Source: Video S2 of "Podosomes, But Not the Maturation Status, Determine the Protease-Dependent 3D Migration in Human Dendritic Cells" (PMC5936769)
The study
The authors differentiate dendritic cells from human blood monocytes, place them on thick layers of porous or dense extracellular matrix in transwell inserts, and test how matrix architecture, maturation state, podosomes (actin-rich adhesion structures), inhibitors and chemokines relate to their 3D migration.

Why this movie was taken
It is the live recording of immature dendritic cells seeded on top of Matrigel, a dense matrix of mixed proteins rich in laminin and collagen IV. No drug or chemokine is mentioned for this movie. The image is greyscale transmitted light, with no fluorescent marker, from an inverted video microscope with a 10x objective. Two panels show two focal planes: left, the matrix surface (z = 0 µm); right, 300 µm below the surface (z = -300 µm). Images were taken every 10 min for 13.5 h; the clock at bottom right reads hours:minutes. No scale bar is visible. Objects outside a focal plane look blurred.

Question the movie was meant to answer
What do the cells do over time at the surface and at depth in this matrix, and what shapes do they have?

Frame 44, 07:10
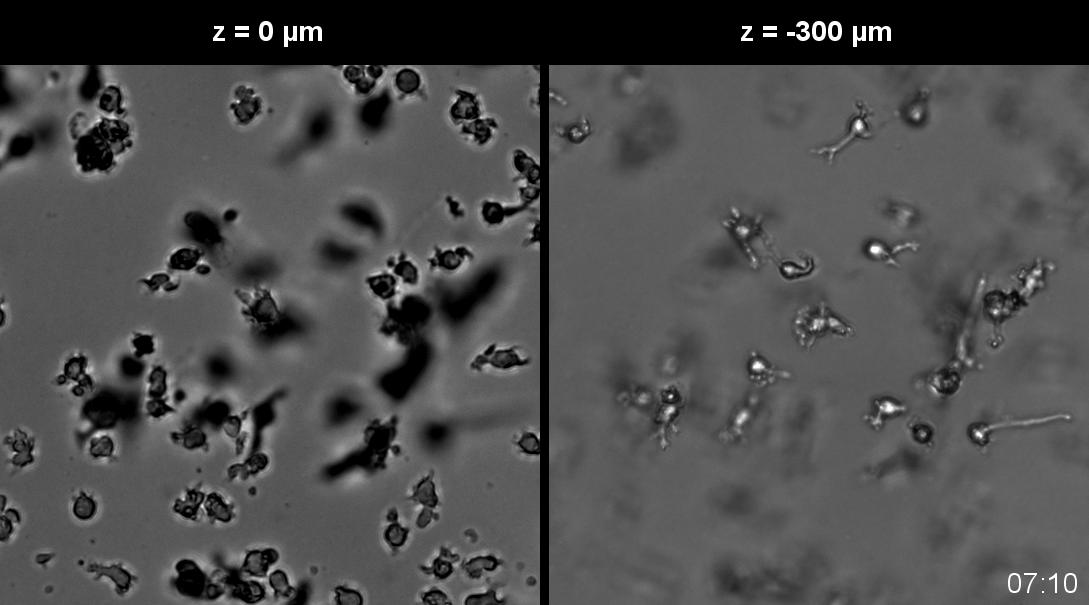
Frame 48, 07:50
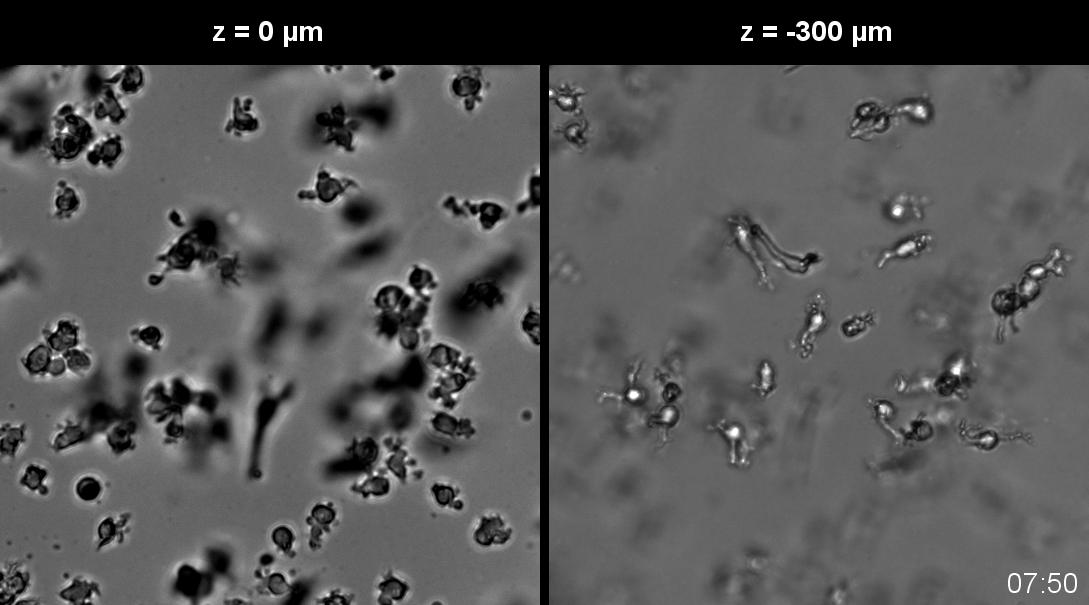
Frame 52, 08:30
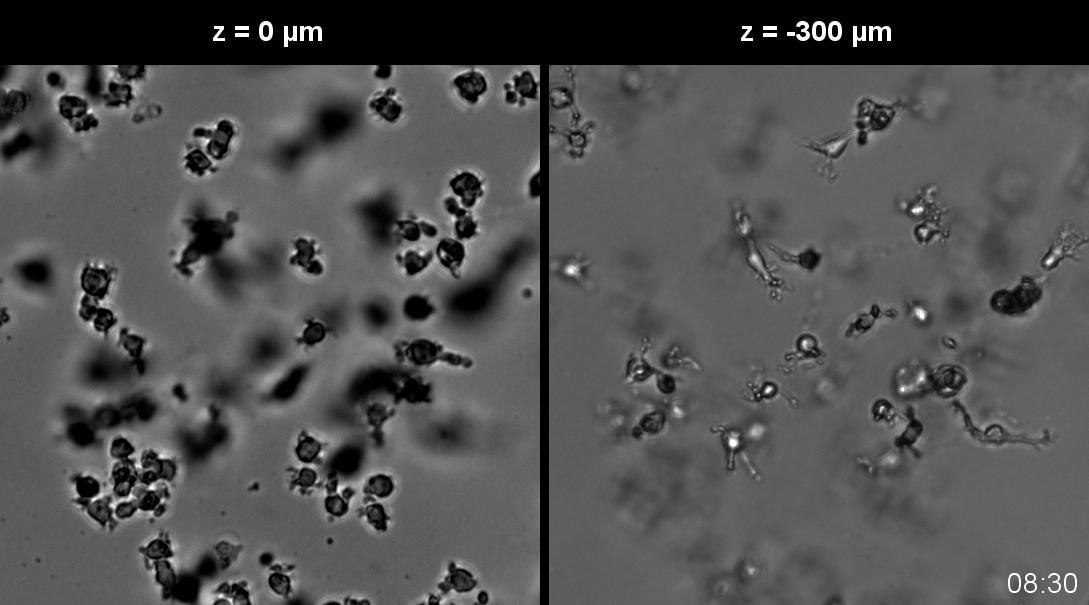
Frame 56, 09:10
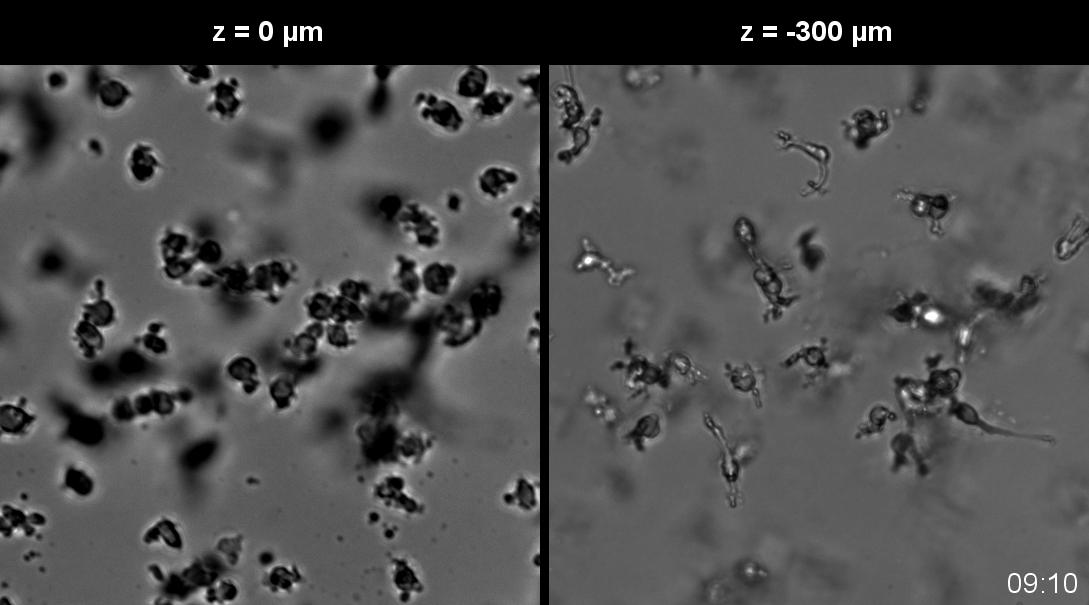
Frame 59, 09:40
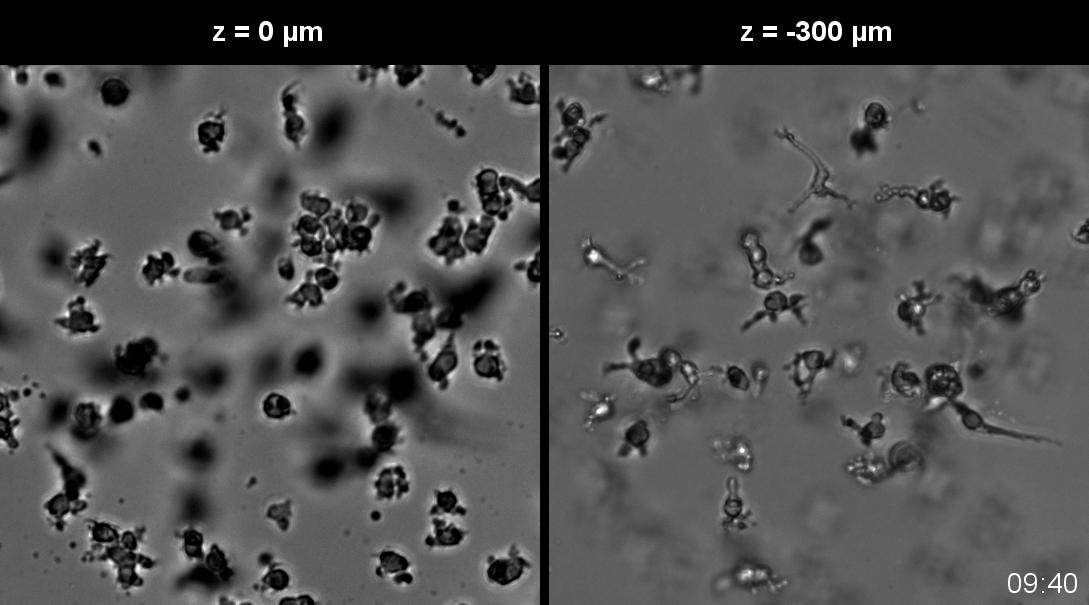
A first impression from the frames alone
Successive cells appear to use the same line through the matrix at depth. Seen: elongated cells with a similar long axis occupy the same narrow strip repeatedly: one from about 06:50, shifting gradually along it to about 11:10; then a bulb-and-strand cell behind a dark body at 11:30 to 11:50; then another spindle at almost the same place at 12:50. Inference: this suggests a lasting in-plane track, made by proteolysis, pushing or fibre alignment, or a pre-existing weak line that orients later cells. It would be a more direct sign of path reuse than the files below the entry sites. Identity between frames is uncertain, and one cell returning is possible.

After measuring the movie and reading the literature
A cell follows another's path, then returns
Deep in a dense gel, in one event, one immature dendritic cell moved down the curved line another cell had left about an hour before, pressed against it, and backed out along the same line; whether the first cell had opened a path was not tested.

Dendritic cells entering a dense gel must make room. If the room stays open, a later cell can move in. The first reader saw similar spindles on one line at depth and suspected a lasting track.

What speaks against a general claim comes first. This is one event with two cells in one movie. Across the movie, 17 returns of elongated cells to vacated ground were not better aligned with the earlier occupant than with neighbours (0.23 against 0.11, p = 0.19). The empty line shows no detectable channel, though that measure had no known empty channel as a positive control. The matrix is unlabelled, no inhibitor was used here, and no second time-lapse exists.

The spindles themselves are real and the deep panel does not drift. Viewing every frame resolves them into two cells. Cell A descends from the central group, lies as a vertical spindle at 09:20-09:40, bends to the lower right and stops. Cell B, bright and above focus, hovers beside the upper end, shifts onto the line at about 10:40-11:20, stretches down it at 11:30-11:50, and stays against A until about 12:40. At 12:50 it is back on the line, and by 13:10 it leaves upwards. The three appearances are A, B going in and B coming out; the reader's first object joined A and B.

The overlap is close. B's midline lies on average 1.0-2.6 px from A's, with a maximum of 8.5 px at its foot on the way out, and B's two passages differ by 0.75 px, for cells 15-25 px wide. Low down both bend the same way, but those rows partly include A's body. Reference stacks show that bright means above focus and dark below, so both cells appear to slope down and B to climb back. About 2% of directions would fit as well; chosen from about 17 returns, that is not significant. A second site shows a faint line between same-axis visits, but measurement did not support it.

For this event I favour a path left by A (about 50%) over B simply reaching for A (22%), chance (15%) and a pre-existing weak line (13%). That A changed the matrix, and how, is untested.

The paper shows holes in Matrigel around these cells and protease dependence, and cites macrophage tunnels, but uses this movie only for shape. The nearest opened work is self-retracing and reuse by epithelial cells on lines; tumour cells reuse tracks in collagen. What is left as new is a single suggestive example in dendritic cells in 3D.

Deciding test: two-colour cells seeded hours apart in fluorescent Matrigel with full z-stacks, with protease inhibitor added after the first tunnels exist.

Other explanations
1. B simply reached towards A (attraction or contact, no track), about 22%. For: B's tip meets A at f70-72 and the bend points at A's body. Against: B first moved sideways onto A's old line; its upper part follows x 730-734, not the straight line to A at (760,540); it returned along the same line. Can combine with a track.

2. A pre-existing weak plane or fibre line guides both cells, about 13%. For: the movie cannot separate it from a cell-made path. Against: uniform fine mesh in the SEM of Fig. 1A; no line visible before A in f48-51, by a measure with limited sensitivity.

3. Chance, with cells spreading outward from the central group, about 15%. For: about 2% of angles match and the event was chosen from about 17. Against: the upper bend matches, depth changes agree, and the route is used in reverse.

4. One cell returning accounts for everything: rejected for A and B, both visible in f51-78; accepted for the third appearance, B returning.

5. Drift, spliced frames or focus jumps: rejected.

6. A tail or tether left by A and climbed by B: not excluded; it would count as a trail rather than a tunnel. Two small static dots at (731,440) and about (735,465), seen from f66 and f70, may be residue of either cell; no strand is seen when the line is empty.

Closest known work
Nearest: PMC8257581 (opened, d'Alessandro 2021): epithelial cells on micropatterned lines leave long-lived footprints, reverse at the edge of visited ground, and later cells move more persistently on conditioned surfaces. Same idea (retracing, and use by later cells); differs in 1D/2D setting, cell type and a deposited footprint. Left as new: one event suggesting the same in dendritic cells inside a dense 3D gel.

PMC5936769 (opened): same cells and gel; holes in Matrigel, and macrophage tunnels cited. No reuse by a second cell, no retracing.

PMC12716403 (opened): cancer cells build collagen microchannels with leaders and followers, and it cites earlier track reuse by Friedl and colleagues. Differs in tumour cells, collagen and days.

PMC10494930 (opened): macrophage MT1-MMP recycling promotes co-invasion of cancer cells; no path followed live.

PMC3578809 (opened): monocyte/macrophage tunnelling in Matrigel; no reuse.

PMC8956187 and PMC10431708 (abstracts only): single cells make their own guidance cues by fibre remodelling; fibroblast tracks guide cancer cells.

My searches found no dendritic-cell path reuse in dense gel; they cover titles and abstracts of open papers only.

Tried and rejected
Occupancy and visit-count maps: show the strip is used, but crowding makes revisit counts uninformative elsewhere. Low-threshold segmentation: merged A and B, replaced by a seeded version. All-pairs orientation test: pseudo-replicated. Deduplicated test: not significant. Search for a visible channel on the A/B line: nothing above background, no positive control for an empty channel. Another same-axis return at (800-850,110-230), f59-70: a cell and its own long strand, not a second user. The (757,256) site: oriented-profile score did not support it.

